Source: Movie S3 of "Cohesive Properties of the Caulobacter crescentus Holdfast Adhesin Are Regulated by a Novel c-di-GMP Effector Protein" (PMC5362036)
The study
Caulobacter crescentus is a freshwater bacterium whose stalked cells attach to surfaces with the holdfast, a polysaccharide adhesin at the tip of the stalk. The authors study HfsK, a putative N-acetyltransferase that binds the second messenger c-di-GMP, and ask what it does for the holdfast and for attachment.

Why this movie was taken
It is part of a set of tests of holdfast under shear stress. Cells lacking hfsK (ΔhfsK) were grown in a microfluidic channel (40 µm wide, 25 µm high) under constant flow of PYE medium containing 1 µg/ml Oregon Green-labelled wheat germ agglutinin (OG-WGA), a lectin that stains holdfast (green). Cells appear dark on a grey transmitted-light background. Single panel; no wild type is shown. A white arrow marks a cell to follow. The printed clock runs from 0.0 to 89.5 s, over 180 frames, so about 0.5 s per frame. Scale bar 3 µm. The flow direction and the time since loading are not stated for this movie.

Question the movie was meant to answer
How do the cells and the stained holdfast material behave under flow when hfsK is missing?

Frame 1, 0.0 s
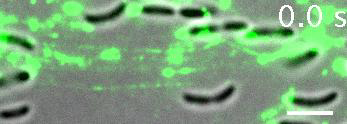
*Caulobacter* stalked cells normally hold to surfaces with a holdfast, a small polysaccharide adhesin anchored to the cell envelope at the stalk tip. OG-WGA binds N-acetylglucosamine-containing sugars in it, so the label reports where holdfast polysaccharide lies, not whether it is glueing anything. HfsK is a putative N-acetyltransferase that binds c-di-GMP, so it could link that messenger to holdfast chemistry. Flow pulls on each cell, and the movie tests whether holdfast made without HfsK stays cohesive and attached to its cell.

Here the ΔhfsK cells still make lectin-binding material, but much of it lies away from any cell. Instead of only compact spots at poles, it forms broad patches, fine dotted streaks and a fainter hazy line, running roughly along the cells' common axis. That suggests material shed or drawn out by shear, though a still frame cannot show its movement or source. Several cells do carry label at one pole, so some material remains cell-associated. The constricted cell is well into division and shows no strong label at either pole, but a dotted streak ends close to one of them and could be its tether. The shared orientation of the curved cells probably reflects flow, whose direction is unknown. No wild type is shown here. In static glass-binding tests, ΔhfsK holdfasts spread over a greater area than wild-type ones and anchored about 3% as many cells as wild type [PMC8449245].

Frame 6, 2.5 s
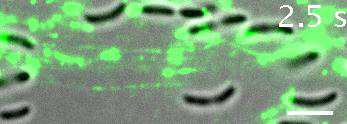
For about 2 s flow moves the ΔhfsK cells by only about 0.1 µm, and then between 2.0 and 2.5 s neighbouring cells in the upper cluster shift together by up to half a micrometre. In the central pair, the unlabelled cell moves sideways most, by about 0.5 µm, while its labelled partner stays nearly in place at its outer end and tilts. The adjacent cell lifts mainly at its labelled end. These cells are therefore held, but loosely enough to swing. A brief change in local flow, contact between neighbours or a slipping tether could each explain the jump.

The OG-WGA patches beneath them keep their position, so cell bodies move relative to that material. The patches and dotted streaks elsewhere also stay put under flow, which suggests deposits stuck to the channel surface rather than strands being carried along now. Probably some ΔhfsK holdfast grips the surface better than it grips the cells. No cell has detached yet, and the dividing cell only trembles.

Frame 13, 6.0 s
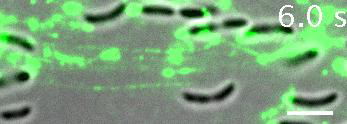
The loosely held ΔhfsK cells rock about their attachments without coming free. The unlabelled cell of the central upper pair keeps its tilt until 5.5 s. By 6.0 s it has dropped about 0.2 µm toward its labelled partner, and both lie flatter. The far end of the neighbour with label at one end settles slightly too. This undoes only a third of the jump at 2.5 s, so a flexible tether that lets a cell swing back is favoured over one that keeps slipping, but not yet shown.

The dividing cell, away from this cluster, shows no clear step. It has been trembling by 0.05 to 0.1 µm from frame to frame, and at 6.0 s it does no more than that. The 6.0 s movement is therefore confined to the cluster, so a local eddy, contact between neighbours or loose single-point attachment explains it better than a change in flow over the whole field.

The OG-WGA patches and dotted streaks hold their positions, so this material still grips the channel surface firmly. No cell detaches, and no labelled material visibly breaks away or is drawn out.

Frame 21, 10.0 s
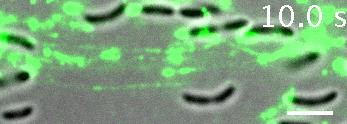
The ΔhfsK cells in the upper cluster swing up and sink back within a short range. The unlabelled cell of the central pair drops a little further by 6.5 s, lifts again by 7.0 to 7.5 s, then falls about 0.2 µm at 8.0 to 8.5 s and goes on sinking gradually until 10.0 s, keeping its slant. Its labelled partner sinks with it. By 10.0 s both are nearly back where they were before the jump at 2.5 s. That return strengthens the case for a flexible tether over an anchor that keeps slipping. Fast lifts followed by slower sinking suggest brief disturbances after which the restrained cells settle back.

The cell just beneath the largest OG-WGA patch sits about 0.1 µm farther from it at 10.0 s. The label at its nearer pole fades, but the patch edge stays put, so that signal was probably overlapping surface material rather than a holdfast carried by this cell, though a change of focus could contribute. No cell detaches, and no deposit visibly stretches or follows a moving cell.

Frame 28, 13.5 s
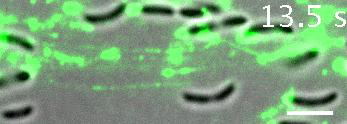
For about 3 s the ΔhfsK cells of the upper cluster only creep, then several swing together between 13.0 and 13.5 s. In the central pair, the unlabelled cell moves sideways by about 0.3 µm, while its labelled partner moves less and tilts more, much as at 2.5 s. The neighbour with label at one end shifts by about 0.1 µm the same way. Cells outside the cluster make no shift that stands out from their usual trembling, and the deposits stay put, so a local disturbance or contact between neighbours explains the jump better than a flow change over the whole field. The unequal responses probably reflect how loosely each cell is held.

At the edge of the field, the small unlabelled cell has crept steadily along its own axis, both ends together, by about 0.2 µm since about 3 s. That is slow, one-way movement, unlike the swings above, and fits a slipping anchor or a lengthening tether.

Signal again covers the nearer pole of the cell beneath the largest patch, supporting overlap with surface-bound material rather than a holdfast of its own. The OG-WGA deposits and dotted streaks still grip the surface, and no cell detaches.

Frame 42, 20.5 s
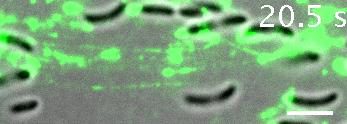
One ΔhfsK cell now takes the largest step so far without being lost. The small unlabelled cell at the edge of the field, below the cell whose pole meets a broad OG-WGA patch, moves about 0.6 µm between 14.5 and 16.0 s, partly sideways and partly along the axis it had been creeping on, then holds its new position to 20.5 s. Both ends shift together with little rotation, so it did not simply pivot about a short anchor at one pole. Probably its attachment slipped and caught again, or a long, slack tether pulled tight in a new place. Slipping, which earlier notes ranked below a flexible tether, therefore stays open for this cell. No labelled trail follows it, so any link is too thin or too poorly stained to see.

The cell beneath the largest patch rocks faster than this: it lies flat at 14.5 s, tilted at 15.0 s, flatter at 16.0 s, tilted by 17.0 s and flat again from 20.0 s. The dividing cell does no more than tremble. The surface deposits again hold still while cells move.

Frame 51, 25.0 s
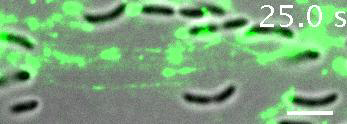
The ΔhfsK cells stay mostly quiet for about 3.5 s, then the upper cluster swings between 24.0 and 25.0 s. In the central pair, the unlabelled cell drops about 0.2 µm toward its labelled partner, which flattens, and the neighbour with label at one end settles by about 0.25 µm at its far end. This closely repeats the 6.0 s pattern. The neighbour's far end had already flipped several times between two heights about 0.15 µm apart, so these attachments probably allow a few preferred positions rather than steady slipping.

The dividing cell trembles as before, by 0.05 to 0.1 µm, with its two halves tending to move together, and takes no part. That keeps the disturbance local to the cluster.

Two cells that meet end to end at a small labelled spot in the same cluster have changed in opposite ways since about 10 s: one has become paler and the other, blurred at first, has sharpened. They have probably tilted in depth about that spot, since a change of focus alone would not favour one and penalise the other so close together.

The OG-WGA deposits, including the thin strand beside the largest patch, stay fixed, and no cell detaches.

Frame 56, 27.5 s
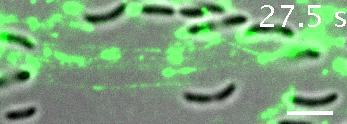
The small unlabelled ΔhfsK cell at the field edge swings back. Between 27.0 and 27.5 s it moves about half a micrometre, mainly sideways to its long axis and with little rotation, in the direction opposite to its step at 14.5 to 16.0 s. It regains its earlier sideways position and loses about half of the distance it had then gained along its axis. A slipped anchor would not be expected to return like this, so the earlier step was probably a swing on a long, thin or poorly stained tether. The slower creep before 14 s is not undone and may still be slipping or stretching of that tether. No labelled thread is visible.

The cell beneath the largest patch flattens in the same half-second, its patch-side end moving the opposite way, and that pole overlaps label again. The central upper pair had moved earlier: by 25.5 s its unlabelled cell undid the 25.0 s drop and its partner tilted again, supporting reversible swinging. The dividing cell hardly moves.

The OG-WGA deposits hold still and no cell is lost.

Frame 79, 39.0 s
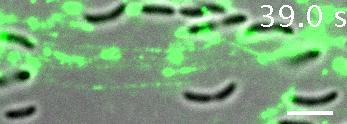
The ΔhfsK cell beneath the largest OG-WGA patch makes the main movement. It lies flat against the patch until 29.5 s; by 30.5 s its patch-side pole has swung about 0.3 to 0.4 µm away, while its opposite pole barely moves. It then rocks by about 0.1 µm and is still tilted at 39.0 s. The swinging pole is blurred and the quiet pole sharp, so the swinging end is probably lifted out of the focal plane and the quiet end lies near the surface. The cell could be held near the quiet, unlabelled pole, or the quiet pole could merely rest there while the lifted pole hangs on a tether that is out of focus.

The neighbour with label at one end dips at its far end by about 0.1 µm at 30.0 s, lifts by about 0.2 µm at 34.0 s and stays up to 39.0 s, as if switching between a few positions. The small cell at the field edge keeps the place it regained at 27.5 s, so its swing on a tether remains the better reading. The deposits stay fixed, and no cell detaches.

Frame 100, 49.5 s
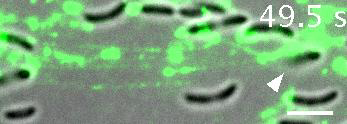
The marked ΔhfsK cell, the one beneath the largest OG-WGA patch, keeps rocking without letting go. Its blurred, patch-side pole moves to and fro over about 0.1 to 0.2 µm, for instance away from the patch by 41.0 and 46.0 s and partly back between, while the opposite pole hardly moves. Repeated returns argue against progressive slipping.

A clue to its restraint is the faint, hazy labelled line that has been present since the start. It lies parallel to the cells' axis, runs from the deposits near the cell whose pole meets a broad patch, passes behind other deposits, and can be followed in parts for about 8 µm toward the marked cell's blurred pole. It is probably a thin holdfast thread above the focal plane. Whether it reaches this cell cannot be resolved.

The neighbour with label at one end dips at its far end by about 0.1 µm at 40.5 s and stays there, while the dividing cell only trembles and drifts, so their attachments respond separately. The broad deposits and the brighter dotted streaks stay fixed and keep their brightness, so there is little sign of bleaching or erosion. No cell detaches.

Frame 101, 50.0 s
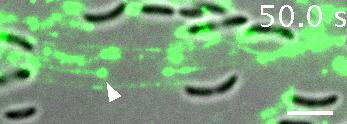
The marked ΔhfsK cell lets go: it sits beneath the largest OG-WGA patch at 49.5 s and is gone by 50.0 s, the first clear loss here. In the same half-second the faint hazy line leading toward it disappears, and a compact labelled blob appears about 12 µm from its blurred pole, on the course of that line, with a thin strand running on to the far deposits. The simplest reading is that the line was a stretched holdfast thread, about 16 µm long, tethering the cell by its blurred pole; it failed near the cell and recoiled into the blob, covering roughly 12 µm in under 0.5 s. Material carried in by flow would not explain why the line vanished, although the recoil itself falls between frames.

Only nearby cells respond. The dividing cell shifts about half a micrometre toward the thread's former path with little rotation, the labelled cell on the other side of the lost one turns about 7° around its labelled pole, and the far end of the neighbour with label at one end dips about 0.1 µm. Probably the loss changed local flow, or the thread had been touching a cell or its tether. The large patch stays put.

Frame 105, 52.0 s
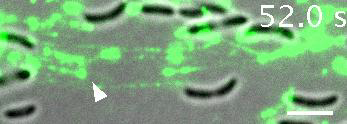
The labelled thread left after the marked ΔhfsK cell was lost now contracts toward its anchored end, near the cell whose pole meets a broad OG-WGA patch. Its terminal blob retreats about 0.8 µm by 50.5 s and 0.3 µm by 51.0 s, then only creeps, about 1.3 µm in all. The strand thickens and brightens as it shortens, as expected if stretched material gathers into less length. Fast recoil followed by slow creep fits a viscoelastic polysaccharide released from tension, and strengthens the recoil reading over material carried in by flow. Flow pushing a slack thread toward its anchor remains possible, since its direction is unknown.

By 52.0 s the blob touches the neighbouring deposit and the strand looks beaded; adhesion between them is a guess. The older deposits stay put and the remaining cells barely move. Probably this holdfast still grips the surface while failing on the cell side, though whether the thread snapped or pulled off the envelope cannot be seen.

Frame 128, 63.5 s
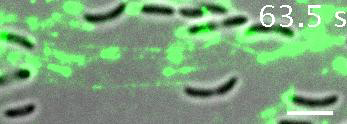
The ΔhfsK holdfast thread left by the lost cell keeps contracting, now slowly: its free end retreats about another micrometre over 11.5 s, roughly 0.4 µm of that by 54.0 s and the rest in small, uneven steps. Its far end stays fixed near the same deposits, and the beads fill in to form a short, thick rod. This long tail after the first fast snap strengthens the viscoelastic reading: stretched polysaccharide probably keeps relaxing and gathering into less length. Cured wild-type holdfasts pressed by a probe showed no measurable creep over 120 s and behaved as an elastic solid [PMC5801468], so slow flow of this kind may mark softer material, though the loading differs. Flow folding a slack thread toward its anchor could add to the shortening.

The free end looks joined to the neighbouring deposit at 56.0 s but is separate again by 58.0 s, bends away briefly at 59.5 s and straightens by 61.5 s. The contact at 52.0 s was therefore transient or only overlap, not lasting adhesion.

The small cell at the field edge hops about 0.25 µm sideways at 53.0 s and returns most of the way within half a second. The other cells and older deposits hardly move, and no further cell is lost. The cell-free remnant still grips the surface after failing to hold its cell.

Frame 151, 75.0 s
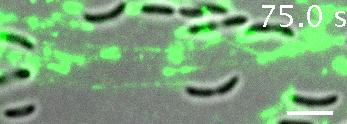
The ΔhfsK holdfast remnant has almost finished relaxing. Its free end retreats only about 0.2 to 0.3 µm in 11.5 s, against about 1 µm over the previous interval, and it stays a short, thick rod beside the same deposits. By 75.0 s the free end again lies against the neighbouring deposit, but this could be another passing contact or overlap.

This plateau suggests the stored tension is largely spent. Flow does not draw the rod out again, so the drag on the attached cell was probably what kept the thread long. If that cell was tethered to this anchor, flow must have run from the anchor toward the cell. Flow would then oppose the shortening, which makes the folding by flow I allowed at 63.5 s less likely than elastic recoil.

The remaining cells shift by no more than about 0.1 µm, the thin strand beside the largest OG-WGA patch persists, and no further cell detaches.

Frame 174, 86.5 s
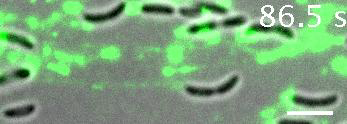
The ΔhfsK holdfast remnant has stopped contracting. It keeps its length and its place beside the same deposits for 11.5 s, which supports the view that its stored tension is spent and that it now sits as a relaxed mass on the surface.

Small movements of the remaining cells go on without loss. The neighbour with label at one end dips by roughly 0.1 µm at its far end at 76.5 s, lifts again from 83.0 to 85.5 s and is down once more at 86.5 s, switching between the same two heights as before. The cell in the upper cluster that has been paling since about 10 s pales further after about 84 s while the cells around it stay sharp, so its slow lift or tilt out of the focal plane continues on a loose attachment; the whole field has not lost focus. Whether it is about to detach cannot be told.

The lower dotted streak and the thin strand beside the largest patch are now somewhat dimmer, without moving. Bleaching is possible, as is slow erosion of the thinnest material. The thick patches look stable, but their saturated signal could hide similar dimming.

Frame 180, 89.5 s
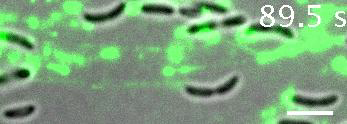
The small unlabelled ΔhfsK cell at the field edge makes one fast reversible swing. It moves about 0.3 to 0.4 µm sideways at 88.5 s, toward the cell whose pole meets a broad OG-WGA patch, flattening slightly, and is back by 89.0 s. Its neighbours stay put, so a local disturbance is likelier than a general flow change. With the returns at 27.5 and 53.0 s, this makes a flexible tether the best account of its sideways moves, while its early creep along its axis may still have been slipping or stretching.

The holdfast remnant keeps its length and stays anchored. The blurred cell in the upper cluster is still there, so its lift has not led to loss.

Over the whole movie, surface-bound holdfast material outlasts one cell's attachment, while most cells stay held but able to rock. This suggests that holdfast made without HfsK grips the surface yet yields into long threads, or comes loose from the cell, under shear. One clear loss and no wild type here mean the movie alone cannot assign that to HfsK.

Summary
*Caulobacter* cells resist flow through an anchor chain: cell envelope, stalk, holdfast, surface. Here ΔhfsK cells stay held for most of the movie but rock by 0.1–0.5 µm, often returning, while OG-WGA-stained deposits remain fixed. The small unlabelled cell at the field edge creeps about 0.2 µm along its axis before 14 s, steps about 0.6 µm at 14.5–16.0 s, and swings back sideways at 27.5 s. The marked cell rocks throughout, its patch-side pole out of focus, and is lost between 49.5 and 50.0 s.

A faint labelled line leading toward that cell is present from 0.0 s and vanishes at 50.0 s, when a blob and strand appear about 12 µm away along its course. The remnant shortens about 1.3 µm by 52.0 s and another micrometre by 63.5 s, then plateaus as a short rod anchored among the deposits. Most probably a holdfast thread about 16 µm long failed near the cell and recoiled viscoelastically. No other cell visibly detaches.

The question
The movie answers this partly. Without HfsK, cells remain attached but mobile under flow, and much lectin-binding material lies away from them as patches and streaks that grip the surface (0.0, 13.5 and 39.0 s). One cell is lost at 50.0 s together with the faint line leading to it, and the contracting remnant (50.0 to 75.0 s) suggests holdfast deformable enough to form long threads, with failure on the cell side. In the companion Movie S1 of the same mutant, a cell moves about 15 µm away from its holdfast patch over 20 min and leaves a labelled blob behind, which fits. The line could not be followed all the way to the cell, and its recoil fell between frames. One loss, no wild type and unstated flow direction mean the movie cannot show that losing HfsK caused this. In static tests elsewhere, ΔhfsK holdfasts stayed on glass, spread wider than wild type, and anchored few cells [PMC8449245].

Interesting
1. Holdfast may stretch roughly tenfold and still recover: a tether of about 16 µm ends as a rod of about 1.5 µm. It recoils about 12 µm in under 0.5 s and then creeps for over 10 s, whereas cured wild-type holdfast under a probe showed no creep over 120 s [PMC5801468]. This would imply a lightly crosslinked polysaccharide. Confidence is fairly high for recoil, low to moderate for the ratio. Test with millisecond imaging, stepped flow, and wild type; vary OG-WGA dose, since a multivalent lectin could itself crosslink the material.

2. Three cells flanking the lost cell or its thread move exactly at its loss: the dividing cell by about half a micrometre without returning by 89.5 s, one labelled cell by a 7° turn, and another by a 0.1 µm dip. Threads or shared local flow may couple cells mechanically, so one failure changes a neighbour's load. Confidence is moderate that the loss and the shifts are linked, low for the mechanism. Test by laser-cutting threads while tracking neighbours and flow beads.

3. A dotted streak ends beside the dividing cell's pole, and faint label just ahead of that pole shifts with the cell at 50.0 s. Such streaks may be working tethers rather than abandoned trails, although their beads stay pinned while the released thread contracts. Confidence is low. Test by imaging their formation from first attachment, cutting them, and reversing flow.

